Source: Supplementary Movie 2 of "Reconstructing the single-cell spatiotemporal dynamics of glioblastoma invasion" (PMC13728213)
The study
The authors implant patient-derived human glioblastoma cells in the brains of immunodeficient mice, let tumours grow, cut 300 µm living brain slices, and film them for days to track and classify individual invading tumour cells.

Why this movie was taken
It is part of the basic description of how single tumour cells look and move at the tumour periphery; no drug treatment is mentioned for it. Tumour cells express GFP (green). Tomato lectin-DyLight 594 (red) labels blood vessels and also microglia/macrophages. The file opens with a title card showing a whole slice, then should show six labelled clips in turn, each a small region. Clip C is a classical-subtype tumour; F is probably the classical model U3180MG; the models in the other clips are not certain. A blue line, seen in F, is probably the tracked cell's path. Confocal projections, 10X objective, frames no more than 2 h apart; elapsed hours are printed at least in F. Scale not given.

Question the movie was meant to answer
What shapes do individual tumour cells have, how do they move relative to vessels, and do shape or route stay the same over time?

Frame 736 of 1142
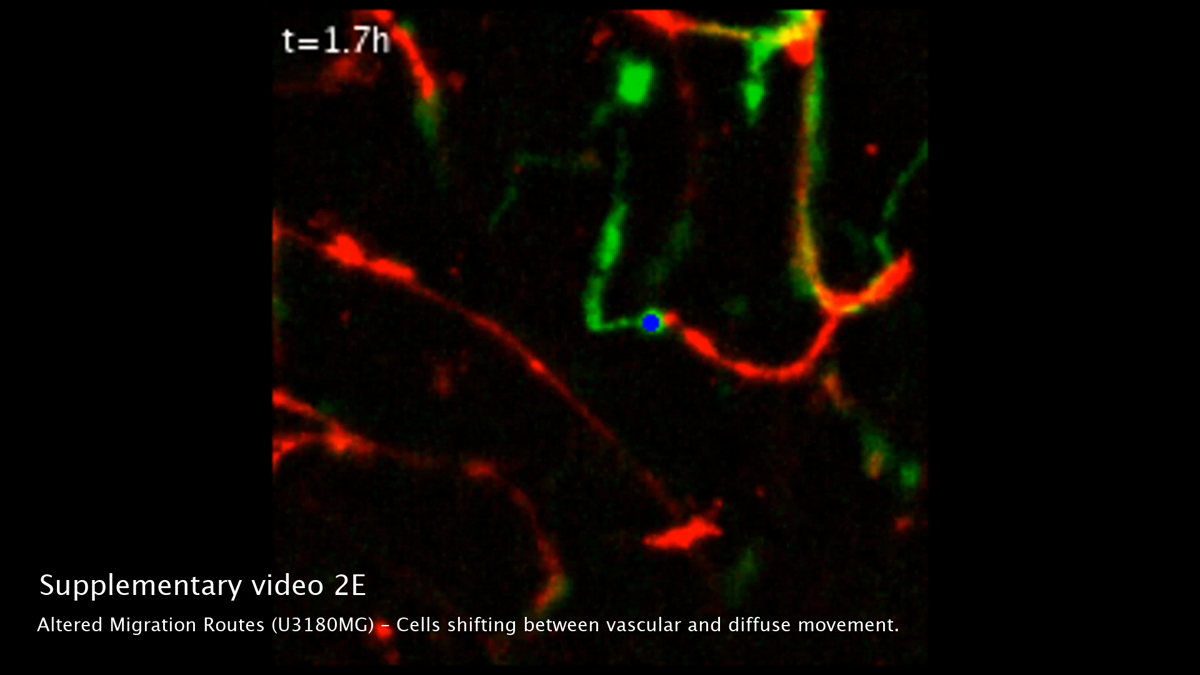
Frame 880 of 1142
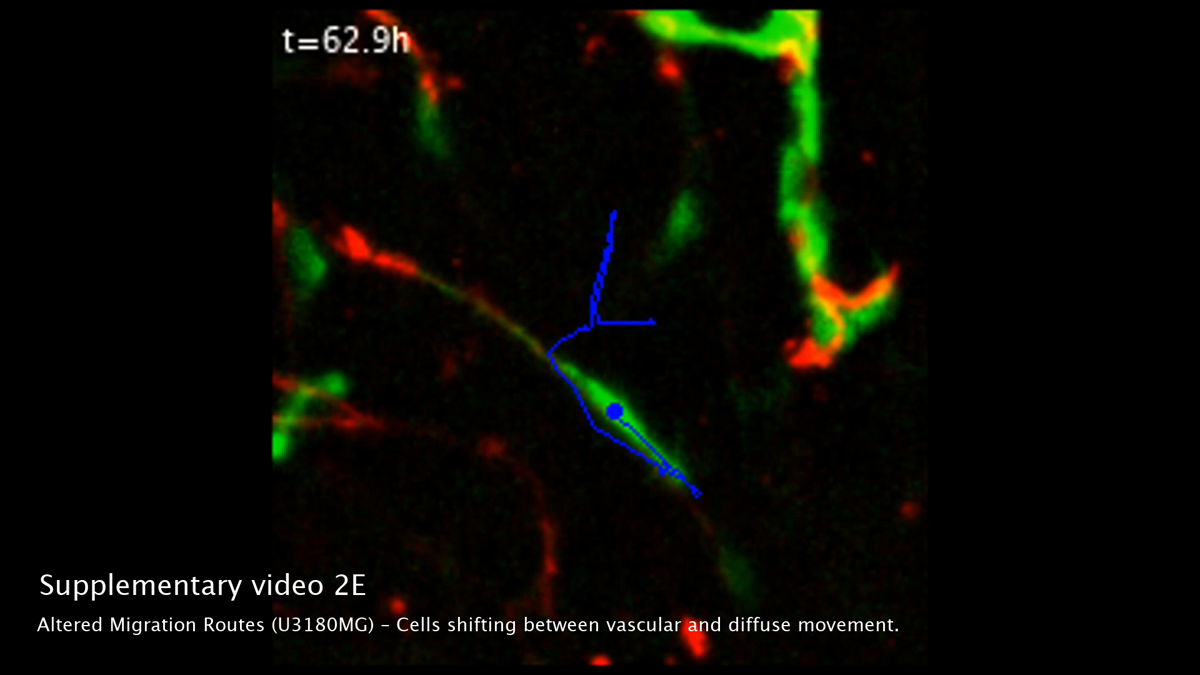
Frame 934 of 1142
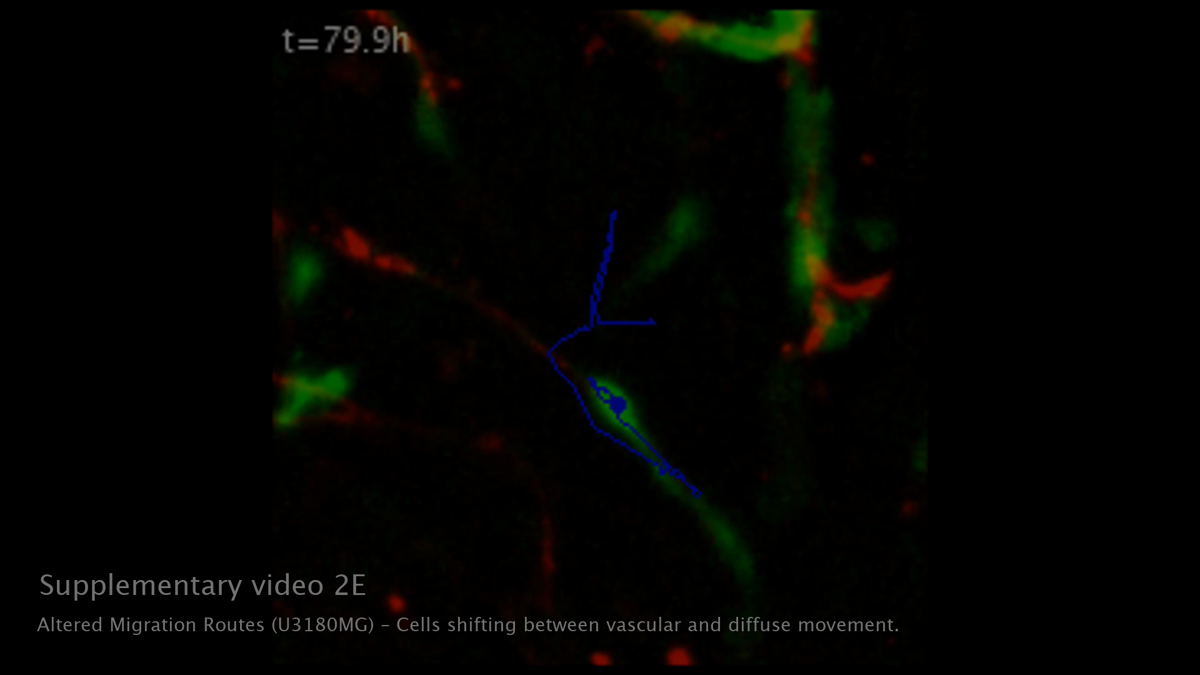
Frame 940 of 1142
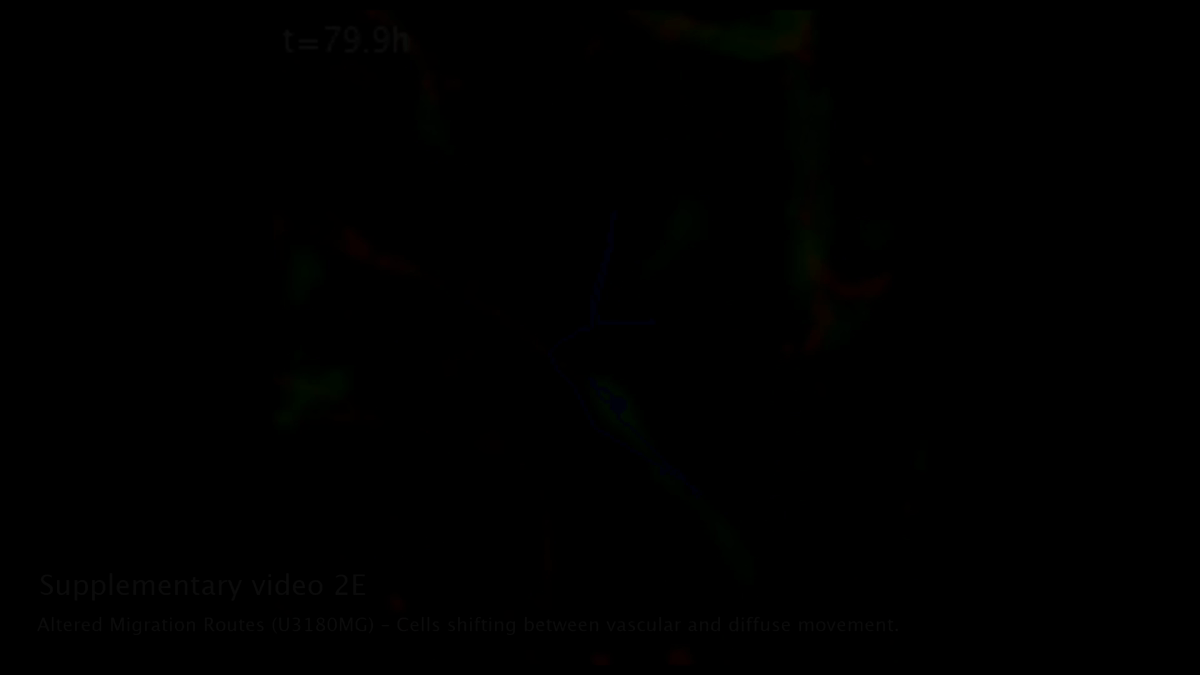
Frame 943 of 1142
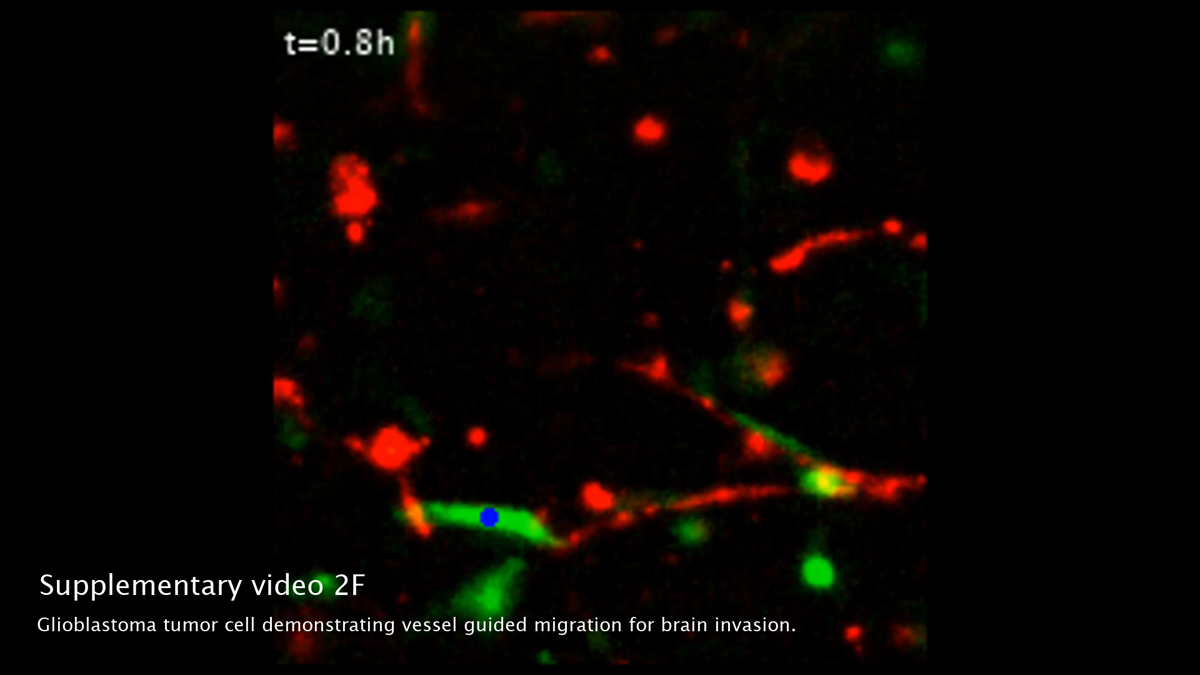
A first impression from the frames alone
A tumour-coated capillary end curls back to a stub. Seen: the curved branch is long at 34.9 h, a short hook heavily covered by GFP at 48.4 h, and a stub at 62.9 h. It had already lost the tracked cell's foot by 7.6 h, nearly 30 h before the main shortening, so loss of that one tether is not an immediate cause. The coating cells gather at the branch point over the same interval. Inference: the cells may reel in the loose vessel, or a vessel losing tension may carry its attached cells with it. Known: vessels without flow can regress. In clip B a long vessel also becomes lined with GFP yet stays in place, so coating alone is not enough; a free end may be needed.

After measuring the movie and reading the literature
Loose capillary end reels in and crumples
In a living brain slice, the loose end of one small blood vessel carrying human brain-tumour cells was drawn back and folded into a stub over about 30 hours, and one similar collapse occurs in another clip of the same tumour model; what pulled the vessels was not tested.

What the data cannot do comes first: there is no uncoated free-arm control, no cutting and no contractility block, so neither the force nor the trigger was tested. The claim below rests on one measured arm in clip E and one further arm in Movie 1F.

In clip E a capillary arm hangs from a Y junction with a free tip. Its length stayed near 183-193 display pixels from 10 to 33 h, then fell to 114 by 48 h and about 50 by 66 h. The first reader's observation stands.

The proposed test was whether marks on the vessel move or vanish. They move: two gaps in the lectin pattern travel toward the junction with the tip, and the arm compacts and folds. Lectin on the arm fell 31% while length fell 39%, but reference regions ranged from -18% to +16%, so label retention is only partial evidence. Retraction with folding is favoured over loss from the tip.

The reader set aside tether loss because the tracked cell's foot left near 7.6 h. The pixels show a second contact: a GFP thread reaches the tip near 30 h, and outboard GFP falls from 67 to 5 by 34.0 h, when the tip starts to move. Several results speak against reading this as the cause. The arm length already fell from 192 to 183 px between 29.8 and 33.1 h. A near-repeated frame and a local displacement lie at 31-32 h. The first contact loss moved the tip by only 3 px.

Movie 1F, the same model, has a second collapse: 184-194 px for about 60 h, then 165, then 70 px in one kept interval. A tumour cell leaves the crossing point, but shortening began about 5 h earlier. So 1 of 3 contact losses was followed at once by sustained retraction.

Tumour cells as motor are also unproven. The bright cell reaches the arm base after onset, the 1F arm was weakly coated, and a coated end in Movie 3E moves no more than 3 px in 79 h; 4 of 7 ends there could be followed and none collapsed.

The paper describes the clip only as a route change and says U3180MG leaves the network undisturbed, p = 0.52. Two local events do not contradict that. Images of Fig. 3C, Fig. 5A and Supplementary Fig. 9 were not seen. Nearest known: glioma cells pull and bend slice vessels; pruned capillary segments retract. I score it as a new case of a known kind.

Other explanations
1. Tumour cells reel the vessel in (main motor 30%). For: GFP on the arm moves inward with it in clip E; U87 cells bend and pull slice vessels. Against: the bright basal cell comes after onset; the coated right stub in clip E and a coated end in 3E stay put; the 1F arm was only weakly coated before collapse (GFP/red 0.09-0.15, starting at 0.10).
2. Vessel-wall contraction or stored-tension recoil (45%). For: the abrupt 1F step. Against: no uncoated arm was seen to do it, and wall tension was not measured.
3. Tip erosion (8%). For: part of the red label is lost, and more fades after 60 h. Against: mark motion. Pruning in vivo can itself proceed by retraction of a pinched segment, so regression by retraction is not excluded and overlaps with 2.
4. Handling or tissue shift as trigger (30%). For: near-repeated frame and displacement at 31-32 h just before onset; medium renewed every 48 h. Against: retraction continues for about 30 h.
5. Focus or projection artefact (under 5%); the right stub, which may leave the plane, is a weak control for the same reason.
Trigger and motor probabilities are separate lists.

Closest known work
Nearest opened paper: PMC4102477 (passages read), Caspani 2014. Glioma cells in mouse brain slices pull pre-existing vessels into grafts and turn 60-70 um straight segments into hairpin bends by flectopodia; lowering Cdc42 reduces bending. Same: slice, attached glioma cells, vessel folding. Differs: U87/U373 lines, hours, connected vessels. What is left as new: two descriptive cases of a free arm folding to a stub or knot in a patient-derived model described as non-disruptive.
PMC5919759 (passages read): obstructed mouse cortical capillaries are pruned by pinching at one end and retraction of the segment. Same outcome; no tumour, in vivo, days to weeks.
PMC13728213 (source, passages read): vessel retraction toward tumour in other models.
PMC4401649 (abstract opening only): zebrafish pruning by endothelial rearrangement. PMC7012982 (abstract opening only): review of co-option.

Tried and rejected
Simple tip erosion: disfavoured by mark motion, though some lectin is lost. The first reader's premise of a single early tether: rejected, since a second contact formed and was lost near onset. Coating plus a free end as sufficient: rejected by a coated 3E end within 3 px over 79 h. The tether as a general trigger: downgraded, 1 of 3 losses. First tip tracker dropped the terminal bead (666 -> 687 px at frame 785) and was replaced. Drift fits after frame 827 jump along a linear vessel and are not used; shifts for 807-809 disagree between windows. In 3E, 3 of 7 end templates were ambiguous or failed (hook, bar left, left V). Movie 1A's tumour-free panels cover only 24 h of label uptake and are a weak control.

